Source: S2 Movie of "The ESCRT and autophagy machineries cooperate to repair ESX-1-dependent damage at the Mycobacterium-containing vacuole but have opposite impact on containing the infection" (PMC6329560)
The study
The authors infect the social amoeba Dictyostelium discoideum with Mycobacterium marinum, which lives in a membrane compartment, the Mycobacterium-containing vacuole, or treat the cells with membrane-damaging chemicals. They examine what the ESCRT and autophagy machineries do in these conditions.

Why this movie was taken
It is part of the description of where ESCRT proteins are during infection. A live D. discoideum cell expresses GFP-Vps32 (green), a subunit of ESCRT-III that can polymerise on membranes. Wild-type M. marinum are red; the vacuole membrane is not labelled. Single panel, spinning-disc confocal; the matching figure shows maximum projections, one every 3 min. The printed clock runs from 00:00:00 to 02:09:00, read as h:min:s. Time after infection at the start is not stated. White arrows were added by the authors. The caption gives the scale bar as 10 µm, but this looks too large for the cell size in the frame, so the scale is unsure.

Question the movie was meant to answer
Where is GFP-Vps32 in an infected cell relative to the bacteria, and does its distribution change over time?

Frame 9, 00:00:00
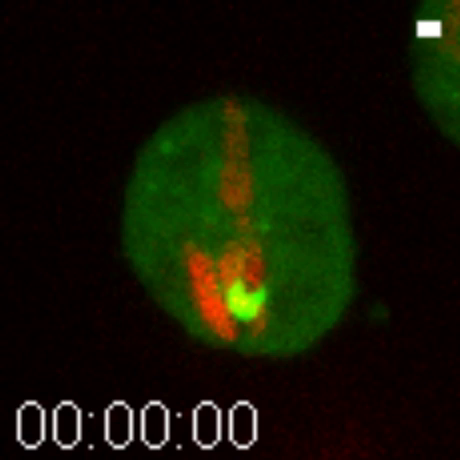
The infected amoeba is a phagocyte whose prey fights back: *M. marinum* survives uptake inside a vacuole and, as known from other work, uses its ESX-1 secretion system to damage the surrounding membrane. ESCRT-III is a candidate responder. Its main subunit, Vps32, normally waits in the cytosol as soluble monomers, polymerises into filaments on membranes that need constricting or sealing, and is recycled by the ATPase Vps4. In other cells, ESCRT-III gathers at wounded plasma membranes and lysosomes. The movie asks whether Vps32 collects near the bacteria, and whether it stays or turns over.

At the start, most GFP-Vps32 is spread through the cytosol, consistent with a large soluble reserve, with a few faint puncta that may be endosomal. Several rod-shaped bacteria lie in the cell, most of them bundled near one edge and a dimmer file reaching the opposite side. Vps32 is already strongly concentrated in one compact, cup-shaped patch against the bundle, while the remaining bacterial surfaces have no comparable enrichment. Recruitment is therefore local, probably to a damaged stretch of vacuole membrane. With that membrane unlabelled, and if this is a projection, neither damage nor direct contact is proven; an endosomal cluster or GFP aggregate remains possible, and persistence or turnover will help distinguish them.

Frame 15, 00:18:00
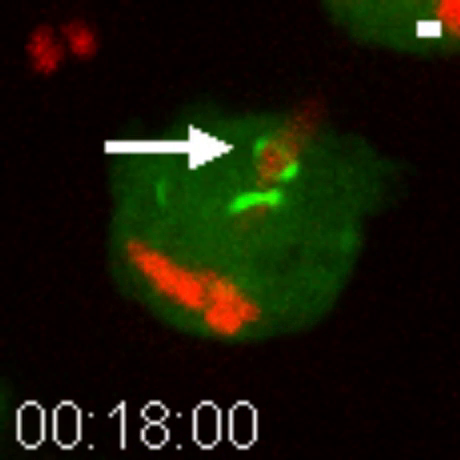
The cell is redistributing ESCRT-III among sites along the bacteria, and Vps32 now encircles one of them. The original cup shrinks to a small patch by 3 min, partly regrows by 6 min, and by 9 min lies at the tip of a bright rod, where the faint inner part of the dim file also ends. At 6 min a separate arc appears at the inner end of the dimmer bacterium, and by 12 min Vps32 forms a ring there, with a bright bar just beyond it, where a fainter inner bacterium begins. The patch beside the bundle is gone by then, either disassembled or moved, which 3-min sampling cannot separate. By 18 min the ring has opened into two patches flanking the bacterium, while the bar has lengthened.

This remodelling argues against an inert GFP aggregate. It fits Vps32 assembling from the cytosolic pool onto membrane around the dim bacteria, probably at damaged stretches, with Vps4 driving turnover. The bar may be another collar seen edge-on, and tilt could contribute to the ring's opening. The brighter bundle now lacks Vps32: its vacuole may be intact, or already lost, and the early cup may have belonged to the dim file rather than to the bundle. Sealing itself is not shown.

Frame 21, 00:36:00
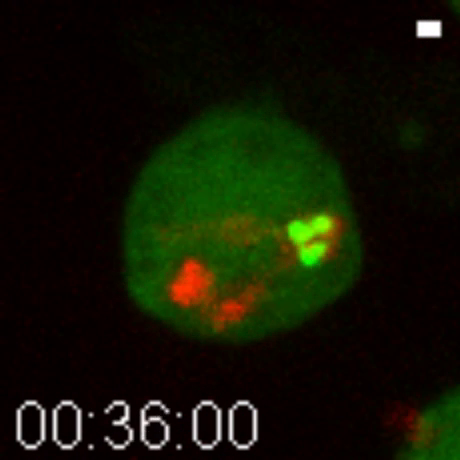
ESCRT-III goes through a second cycle here: the first assemblies almost all disperse by 24 min, then a larger one builds among the dimmer bacteria. By 21 min a faint Vps32 ring sits at the outer end of the dim bacterium, near the cell edge. It therefore seems to have travelled along the rod, and the paired patches at 18 min were more likely this ring in side view than a ring opening. The bacterium sliding through a fixed collar, or disassembly and fresh assembly, would look similar at 3-min sampling. By 24 min the ring is barely detectable and the bar is a diffuse patch with about a quarter of its Vps32 signal at 21 min. The bacteria stay sharp, so Vps4 probably returned most subunits to the cytosol within 3 min.

Vps32 reaccumulates at the inner end from 27 min, as two patches by 30 min. It then more than triples by 33 min as elongated bands on inner bacteria that have swung into view, and holds that level as a bright lobed cluster at 36 min. Renewed membrane damage probably drives this, although Vps32 hidden in depth may have come into view with those bacteria. The bright bundle remains without obvious Vps32, so bacteria in one cytoplasm evidently face different local membrane conditions.

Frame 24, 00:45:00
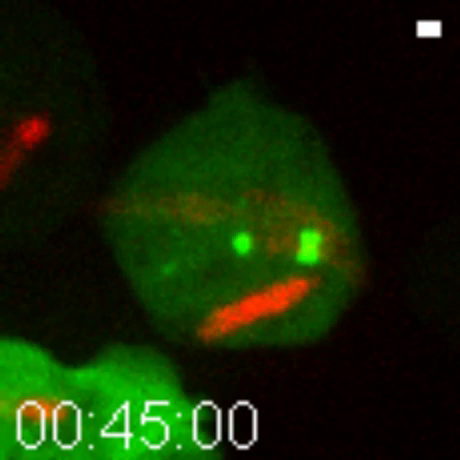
The cell organises the lobed ESCRT-III cluster into a collar among the dimmer bacteria, then part of this assembly separates. At 39 min Vps32 forms a bright closed ring with a dim centre, so the lobes at 36 min were probably parts of this ring, still filling in or seen obliquely. By 42 min it is a beaded bar about a quarter longer than the ring was wide, and by 45 min a shorter bar with thickened ends. A collar turning edge-on would give a bar, but not a longer one, so the assembly probably also stretched or reorganised between the frames.

A separate bright Vps32 punctum lies further inward at 45 min. The bar and punctum together hold about as much Vps32 as the longer bar did at 42 min, so the punctum probably broke off the collar, although new assembly on another membrane matched by loss from the bar would give the same total. A fainter spot on the opposite side of the cell, seen in most frames since 24 min, could be endosomal. The bright bacteria, previously two clumps, now lie as one long rod-shaped bundle, still without obvious Vps32.

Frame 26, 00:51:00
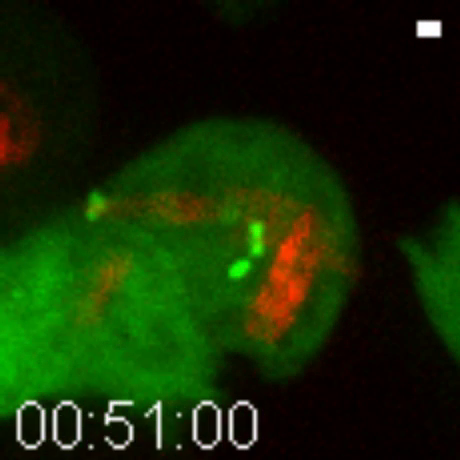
The cell keeps ESCRT-III assembled beside the dimmer bacteria while shifting its position, and a new Vps32 site appears at the far end of that file. At 48 min the bar is still in place and the bright punctum lies close to it on the bacteria. By 51 min a thinner bar and an elongated punctum sit further inward, reaching from the flank of the inner bacteria into the cytosol, and a faint patch is just visible where the outer and inner dim bacteria meet. The collar has probably slid or been carried off the rods and lost some subunits, though loss of one assembly and growth of another would look similar.

The new patch caps the outermost tip of the dim file, where it meets the cell edge. Fresh damage at that vacuole end is one guess; plasma membrane stressed by a protruding bacterium, or Vps32 in the adjoining neighbour, are others. That brighter neighbour now presses against or overlaps the cell, and its own bacterium shows no clear Vps32 enrichment. The bright bundle turns and broadens, again without an obvious coat.

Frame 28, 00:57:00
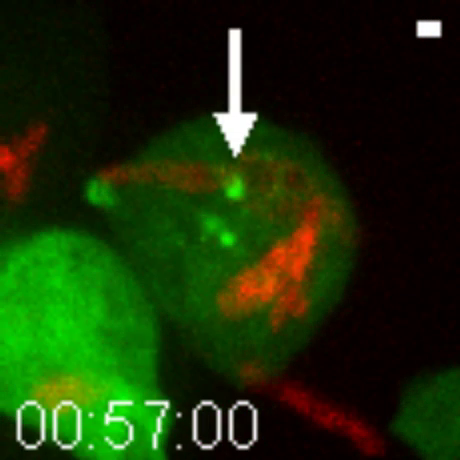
The cell breaks up its ESCRT-III assembly and keeps a focus at the junction between two dim bacteria. At 54 min Vps32 forms a beaded chain reaching from that junction into the cytosol, so the bar and punctum probably belong to one connected or closely packed set of membranes. By 57 min a compact patch remains at the junction, marked by the authors' arrow, while two weaker puncta lie clear of visible bacteria. These may be membrane fragments or endosomes leaving the vacuole, or remnants being disassembled.

The outer cap has persisted for at least 6 min and now looks like a small cup. It stays with this cell as the neighbour withdraws, which makes Vps32 in the neighbour unlikely; vacuole or plasma membrane stress both remain possible. The bright bundle splays into several rods, still uncoated. Another rod now touches the opposite cell edge, mostly outside, without Vps32; whether it is arriving, leaving or merely adjacent is unclear.

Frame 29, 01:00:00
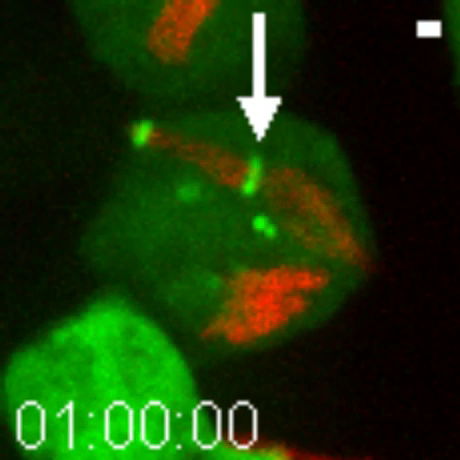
The cell rebuilds ESCRT-III as compact transverse bands at both ends of the same dim bacterium. At the inner junction, the patch of 57 min is now a bright bar spanning the file where it meets the next bacteria. The outer cup has become a similar bar across the tip at the cell edge, now present for at least 9 min. Both fit collars seen edge-on, though the inner one could have grown or simply turned into view. Vps32 may be holding or resealing vacuole membrane at the bacterial poles, or narrowing a neck between adjoining compartments; the outer band could instead mark plasma membrane strained by an exiting bacterium.

A bright pair of puncta remains beside the file, with a weaker spot further away, so not all the off-file Vps32 at 57 min was simply being disassembled. The bright bundle is compact again and largely uncoated. The rod at the opposite edge no longer touches this cell, which favours mere adjacency or departure over uptake.

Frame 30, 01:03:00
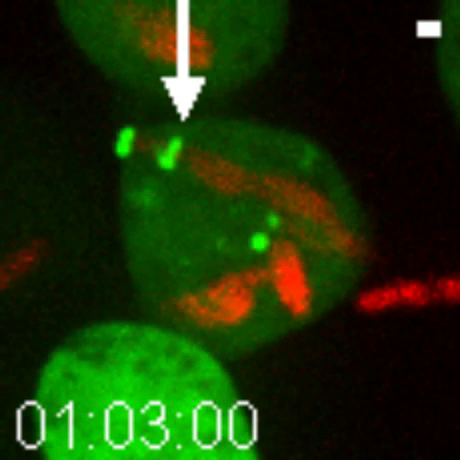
The cell now carries its inner ESCRT-III collar most of the way along the dim bacterium toward the outer pole. The transverse Vps32 bar has left the junction with the next bacterium and lies close to the outer bar, with only a faint strip of bacterium between them. The rod's inner end has barely moved, so the collar probably slid along it, as the ring seemed to by 21 min, although loss at the junction and fresh assembly further out would look the same.

A moving collar weakens my idea of a fixed neck between compartments. Vps32 may instead follow the edge of vacuole membrane retracting along the rod, perhaps as it tears. Both bars are brighter, suggesting added subunits, though focus could contribute. The outer one, now present for at least 12 min, sits at a corner of the cell margin, so plasma membrane involvement remains possible.

The paired puncta separate, showing they were distinct assemblies. The bright bundle splits in two and remains largely uncoated.

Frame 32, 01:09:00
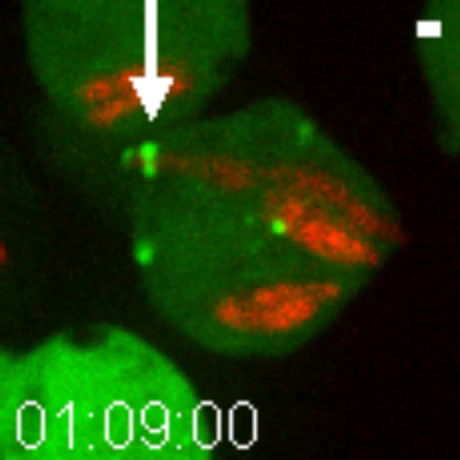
The cell brings its two outer ESCRT-III assemblies almost together at the bacterial pole, then loses most of one. By 01:06 the inner collar is V-shaped, probably a tilted ring, and closer to the outer cup, which is already dimming. By 01:09 the cup is a faint arc with less than a tenth of its Vps32 signal at 01:03. The collar remains bright and beaded but does not gain what the cup lost, so the cup's subunits more likely returned to the cytosol than passed to the collar; focus could exaggerate the loss. Slower collar movement fits vacuole membrane retracting toward its last patch. However, the collar now lies at the cell margin with the arc slightly beyond it, so a bacterial tip straining or crossing the plasma membrane is at least as plausible.

One half of the bright bundle pivots until its inner end overlaps the long-lived puncta, and one stays at its tip. The puncta barely move, so this may be an encounter rather than recruitment. Another bright punctum appears along the cell edge, possibly the earlier diffuse patch compacted and displaced.

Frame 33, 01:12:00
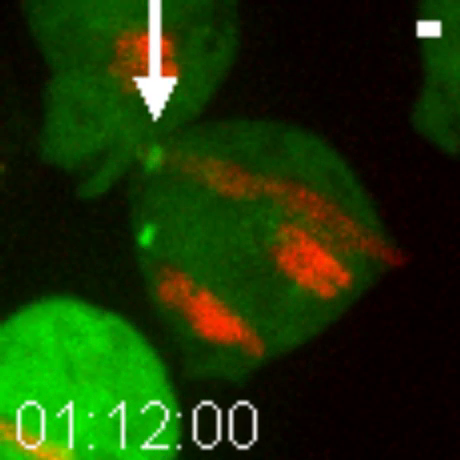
The cell now dismantles most of its visible ESCRT-III. The beaded collar at the outer pole of the dim bacterium shrinks to a faint patch, and the arc beyond it is almost gone. The punctum at the tip of the bright bundle disappears too, as does the one on the cell's far margin. Vps4 probably returned these subunits to the cytosol, as a repair cycle ended or its membrane was lost. The edge punctum stays bright, so bleaching or a general loss of focus is unlikely, although individual sites could have moved out of focus.

With no Vps32 left on it, the bright bundle probably only met that punctum in passing. At the opposite end of the dim file, a bacterium draws the cell margin into a point and reaches slightly past it without Vps32, so deforming the plasma membrane is apparently not enough to recruit ESCRT-III. A neighbour's lobe now touches the outer pole, but no bacterial transfer is visible.

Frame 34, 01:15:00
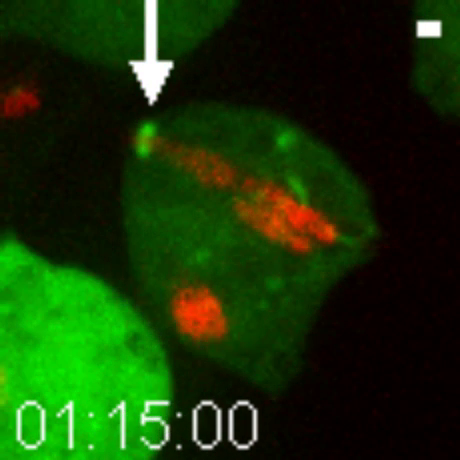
The cell rebuilds ESCRT-III at the outer bacterial pole within 3 min, so my suggestion that a repair cycle had ended there was premature. Vps32 again forms two bright lobes with bacterial signal between them, as expected of a collar seen edge-on. A trace of bacterium extends past it at the cell margin, so the collar may grip a tip crossing the plasma membrane, or the rim of torn vacuole. It stays with this cell as the neighbour withdraws.

The bright edge punctum is gone, disassembled, moved or possibly absorbed into the collar. Vps32 also appears in a new cortical punctum and a short arc beside the inner bacteria, now overlapped by half of the bright bundle.

At the opposite corner, the protruding bacterium has withdrawn or left, and faint Vps32 strands run from the remaining rods to the margin. They may line membrane it left behind, so ESCRT-III could respond there after a delay, weakening my claim that deformation alone recruits none.

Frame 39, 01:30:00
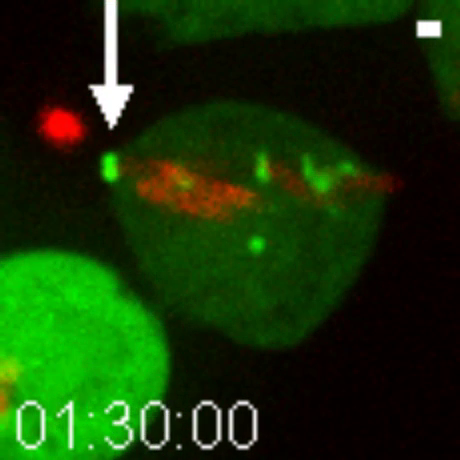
The cell now holds an ESCRT-III collar at the outer bacterial pole for the whole 15 min, unlike the earlier short-lived assemblies. Vps32 forms a bright bar at the cell margin, and a bacterial tip extends past it until 01:24, then is no longer seen by 01:27. The tip may have pulled back, the collar may have slid to its end, or membrane may have sealed behind it; no released bacterium is traceable. In other work, *M. marinum* leaves *Dictyostelium* through an actin-rich ejectosome, so a plasma membrane role is plausible, but actin is unlabelled.

Around the opposite rods, Vps32 strands grow into bright, branched arcs, with a bar at their inner end, probably on extensively damaged or remodelling vacuole membrane. A bacterial tip again protrudes there, without its own collar, so my suggestion that it had left is doubtful.

Half of the bright bundle carries transient puncta as it swings across the cell; the other half disappears after 01:24, its fate unresolved.

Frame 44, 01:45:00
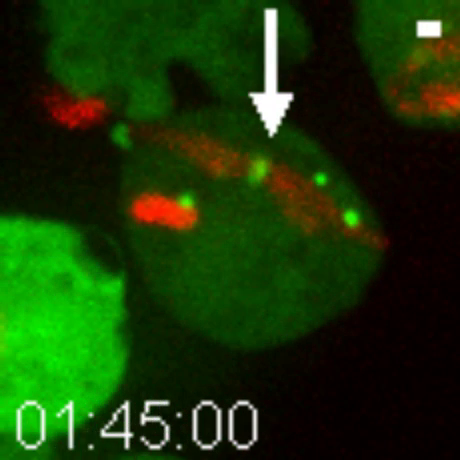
The cell is winding down its long-held outer ESCRT-III assembly while keeping a focus where the two dim files of bacteria meet. At the outer pole, Vps32 rounds up into a compact blob at the pointed cell margin and stays bright until 01:39, at least 24 min in all, apart from a dip to about half at 01:36. The outer rod is barely visible at 01:36 and clear again by 01:42, so the cell is probably turning in depth, which could explain the dip. By 01:42 Vps32 is a faint cup around the bacterial tip with about a tenth of its signal 3 min earlier. That rod and puncta elsewhere are bright, so its subunits were probably released rather than bleached or out of focus. A bacterium still ends at this cup, which weakens the idea that membrane sealed behind an escaped one.

Around the opposite rods, the branched arcs condense into one bright clump by 01:33, and only two puncta line the rods by 01:42. This fits a broad damage response shrinking to a few sites, perhaps as membrane is repaired or lost. The inner bar curves around the rod ends at 01:39, then weakens into a patch spanning the junction, consistent with a collar there.

The bright bundle swings away from the file and meets one punctum, but still lacks a coat.

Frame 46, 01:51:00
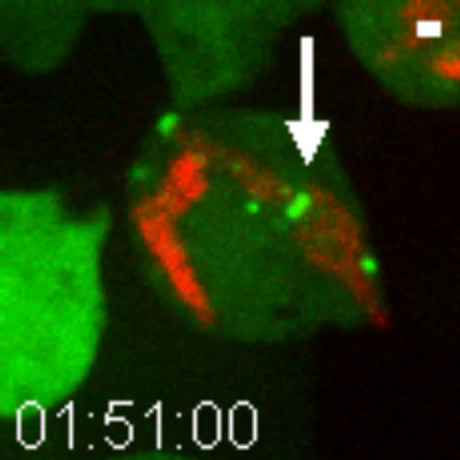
The cell rebuilds ESCRT-III at the junction between the two dim files, as it did at 01:00. Vps32 there more than doubles, from a weak patch to a bright two-lobed bar by 01:48 and a compact bar by 01:51, at the position the authors mark. The bar crosses the file, as a collar seen edge-on would, and the repeated assembly suggests persistent membrane stress or a narrow neck between bacterial compartments.

The outer cup forms a brighter crescent capping the bacterial tip at 01:48, then a compact patch just beyond it. I was therefore premature in saying this site was winding down. Of the two puncta along the opposite rods, one fades while the other persists, and the tip protruding there still lacks a collar.

The punctum on the bright bundle dims by 01:48, again suggesting no lasting recruitment. A second bright segment lies inside by 01:51, as the clump outside the outer pole disappears. Uptake is possible, but so is the missing half returning to view.

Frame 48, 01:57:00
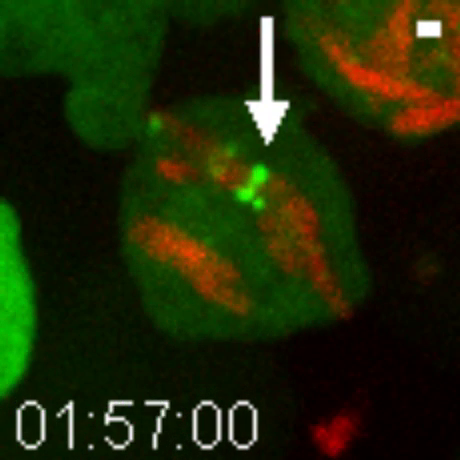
The cell now concentrates ESCRT-III at the junction between the two dim files while its other sites decline. The junction bar, bright since 01:48, stays intact at 01:54. By 01:57 it holds more Vps32 and has resolved into two large lobes joined by a thin bridge, with a small punctum beside them. This is probably a collar tilting to show its two sides, though it could be starting to fragment, as the assembly did at 54 min. Its growth fits continuing membrane stress there. On the outer file, a small Vps32 spot lies close to the bar at 01:54, and by 01:57 a weaker, partly ring-like haze appears around the middle of that file, perhaps a new site.

The outer-pole patch fades by 01:54 and stays weak, and the punctum along the opposite rods disappears. Near those rods, a bacterium extends outside the margin at 01:54, then a compact bacterial clump lies clear of the cell. Release is possible, but so is a passing extracellular bacterium; no Vps32 marks the contact. The halves of the bright bundle separate, still uncoated.

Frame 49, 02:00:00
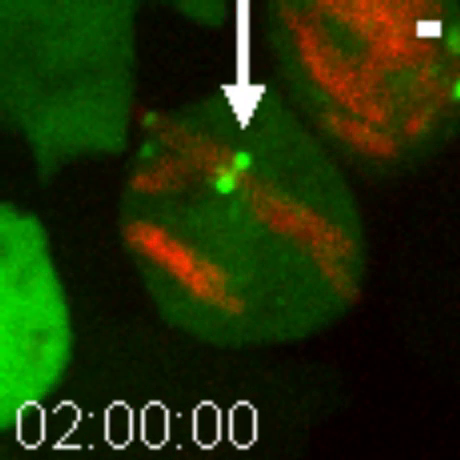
The cell maintains its junctional ESCRT-III collar, now visible for at least 12 min. Vps32 sits in two compact, rounded lobes on opposite flanks of the bacterial file, spaced about as before and holding about the same total signal, while the bridge between them has dimmed and overlaps faint bacterial signal. This fits a ring around a bacterium or narrow neck, seen edge-on, and makes the fragmentation I considered at 01:57 less likely, although two separate puncta would look similar. Continued membrane stress there probably keeps subunits joining as Vps4 removes others, but exchange within the collar cannot be seen.

The small punctum beside the collar and the haze on the outer file are no longer distinct. They have dispersed or joined the collar, so the haze was not a lasting new site. At the outer pole, a dim bacterial tip reaches slightly past the cell margin beyond a weak Vps32 punctum, and a second faint punctum appears nearby along the margin. The inner rods line up toward the junction, and the bright bundle stays uncoated. The heavily infected neighbour also shows bright Vps32 puncta, so such assemblies are not unique to this cell.

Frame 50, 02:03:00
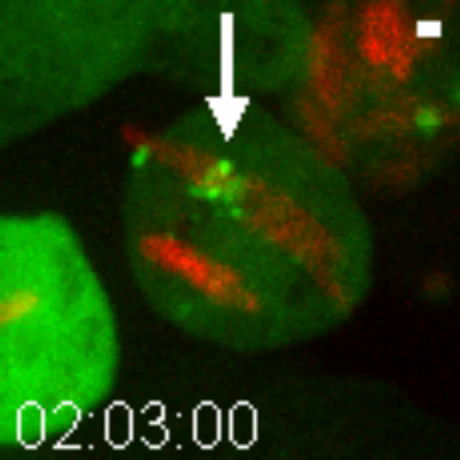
The cell reorganises its junctional ESCRT-III collar into a cluster of smaller assemblies. The two compact lobes give way to several uneven Vps32 foci and a diffuse patch around the end of the outer file, with one punctum trailing into the cytosol. This is more than the two sides of a single tilted ring, so I dismissed fragmentation too readily at 02:00. Total Vps32 at the site does not fall and may rise slightly, so this is not net disassembly. Filaments are probably being redistributed, with loss in some places offset by new assembly on more damaged membrane, or carried on membrane that is being shed as the bacteria swing into line.

At the outer pole, the two faint puncta are replaced by one bright, elongated focus, through merging or renewed assembly. It lies beside the base of a bacterial tip that extends further and more clearly past the cell margin than at 02:00, and does not visibly encircle it, so a plasma membrane collar remains unproven.

The bright bundle stays uncoated. A bacterium in the GFP-rich neighbour has no distinct Vps32 focus; its overlap is probably with cytosolic GFP.

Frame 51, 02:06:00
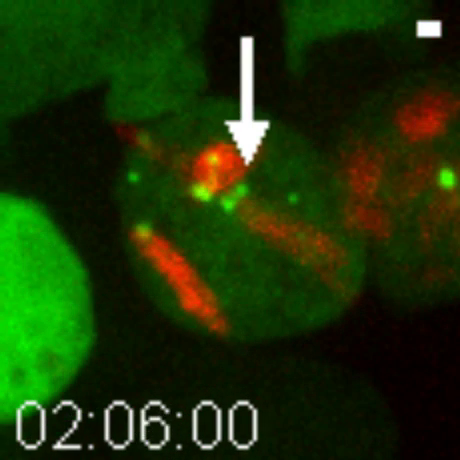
The cell gathers its scattered junctional ESCRT-III into a few compact foci beneath a bright, rounded bacterial clump that was not visible 3 min ago. One Vps32 focus sits on the clump's inner edge and a two-lobed one lies between it and the inner rods, with a weaker punctum and strand over the clump. Growth cannot produce such a clump in 3 min. It is as bright as the bright bundle and more than twice as bright as the dim rods, so it is probably the missing half of that bundle, now end-on or back in the imaged depth, rather than a rod of the outer file. Vps32 may mark stressed membrane where the dim files meet; its contact with the clump could be projection only.

At the outer pole, the elongated focus is replaced by a small punctum along the cell margin and a faint patch on the still-protruding bacterium, so it was short-lived. A weak Vps32 patch caps one end of the bright bundle; as earlier contacts there were transient, this may not be lasting recruitment.

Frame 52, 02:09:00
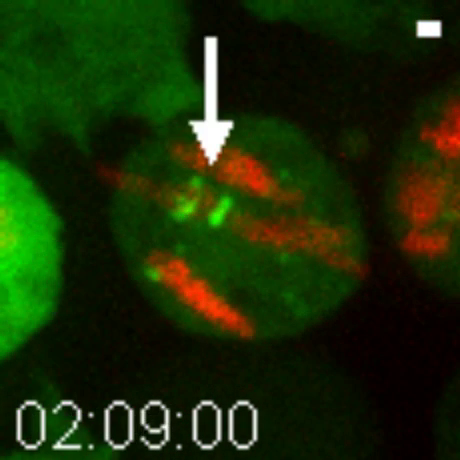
The cell ends the movie with two ESCRT-III assemblies in series on the dim file. One Vps32 bar crosses the gap between the outer file and the inner rods, as a collar seen edge-on would, and a looser, ring-like cluster surrounds the inner part of the outer file, with bacterial signal inside it. The foci at 02:06 were probably these same two sites, now turned into view or reorganised, since their combined Vps32 signal is unchanged.

The rounded clump is replaced by an elongated bundle beside the file, similarly bright and clear of Vps32, while the outer file remains visible. This strengthens the reading of the clump as the missing half of the bright bundle seen on end. The outer tip still protrudes but has lost its foci; a small Vps32 patch persists at one end of the other bright bundle.

Over 129 min, Vps32 repeatedly assembled and dispersed at restricted sites, mostly bacterial poles and junctions. That fits dynamic recruitment to stressed vacuole membrane, though damage and repair remain inferred.

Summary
*Dictyostelium* keeps most Vps32 soluble in the cytosol and assembles it locally beside some *M. marinum*. Known ESCRT-III biology suggests polymerisation on membrane and Vps4-driven recycling. At 00:00 Vps32 formed one cup against the bundled bacteria. This shrank, and a ring and bar appeared around the dimmer bacteria by 12 min. Almost all assemblies dispersed at 00:24; Vps32 returned from 00:27, more than tripled between 00:30 and 00:33, and formed a larger collar at 00:39. From 00:51 a second site formed at the outer bacterial pole by the cell edge. A collar apparently slid from the inner junction toward this pole between 01:00 and 01:06. Most assemblies were gone at 01:12, yet the outer one was rebuilt by 01:15 and, apart from a dip at 01:36, stayed bright until 01:39. The junction collar re-formed by 01:48, had two lobes at 01:57, spread into several foci at 02:03 without losing total Vps32, and ended as a bar plus a ring-like cluster at 02:09. Assemblies lasted from about 3 min to more than 20 min, and sites were reused. Single ESCRT-III assemblies on yeast endosomes last 3–45 s (PMC5665648), so these are larger or continually renewed structures. Repair of damaged vacuole membrane is the likely function, though neither damage nor sealing was shown.

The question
GFP-Vps32 is mostly cytosolic, with bright patches, rings and bars at restricted places beside or around bacteria, especially poles and junctions. Some puncta lie away from bacteria, as at 00:57 and 01:12. Its distribution clearly changes: the starting cup (00:00) is replaced by a ring and bar (00:12), nearly all is dispersed at 00:24 and most again at 01:12, and junction assemblies return (01:57, 02:09). The movie therefore answers the change over time clearly, and location only partly. The vacuole membrane is unlabelled and projection can superimpose separate structures, so contact with that membrane is inferred. In the paper's companion movie with the membrane marker AmtA-mCherry, Vps32 patches do border the vacuole and the bacteria and change place between 9-min frames, which supports the inference. With 3-min sampling, movement cannot always be separated from disassembly and reassembly.

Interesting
1. The bright bundle stayed largely uncoated apart from transient puncta, while dimmer bacteria recruited Vps32 repeatedly, mostly at poles and junctions; even the early cup may have belonged to the dim file. ESX-1 acts at bacterial poles, and another damage responder, TrafE, is recruited mostly near them (PMC10181826). Bacteria in one cell may differ in vacuole integrity, membrane loss or ESX-1 activity. The difference is fairly clear; its cause is unknown. Test: co-image a vacuole membrane marker and a damage reporter, and compare ESX-1 mutants.

2. Vps32 collars seemed to slide along a rod (00:18–00:21, 01:00–01:06). In the second case the rod's ends hardly moved while the collar did. Collars may follow a retracting membrane rim. Confidence is moderate for displacement and low for sliding. Test: fast volumetric imaging with a membrane marker, plus photobleaching or photoconversion to separate movement from subunit exchange.

3. One outer assembly, held about 24 min, lay where a bacterial tip reached past the cell edge until 01:24, whereas the opposite protruding tip lacked its own collar. During ejection of *M. marinum* from *Dictyostelium*, ESCRT and autophagy proteins at the bacterium's distal pole are reported to protect the host, with Vps4 completing the seal (PMC11552500). ESCRT-III may therefore sometimes act at plasma membrane strained by an exiting bacterium. Confidence is low, since vacuole membrane could lie there too and no exit was seen. Test: label plasma membrane and ejectosome actin, add an external dye, and perturb ESCRT function.

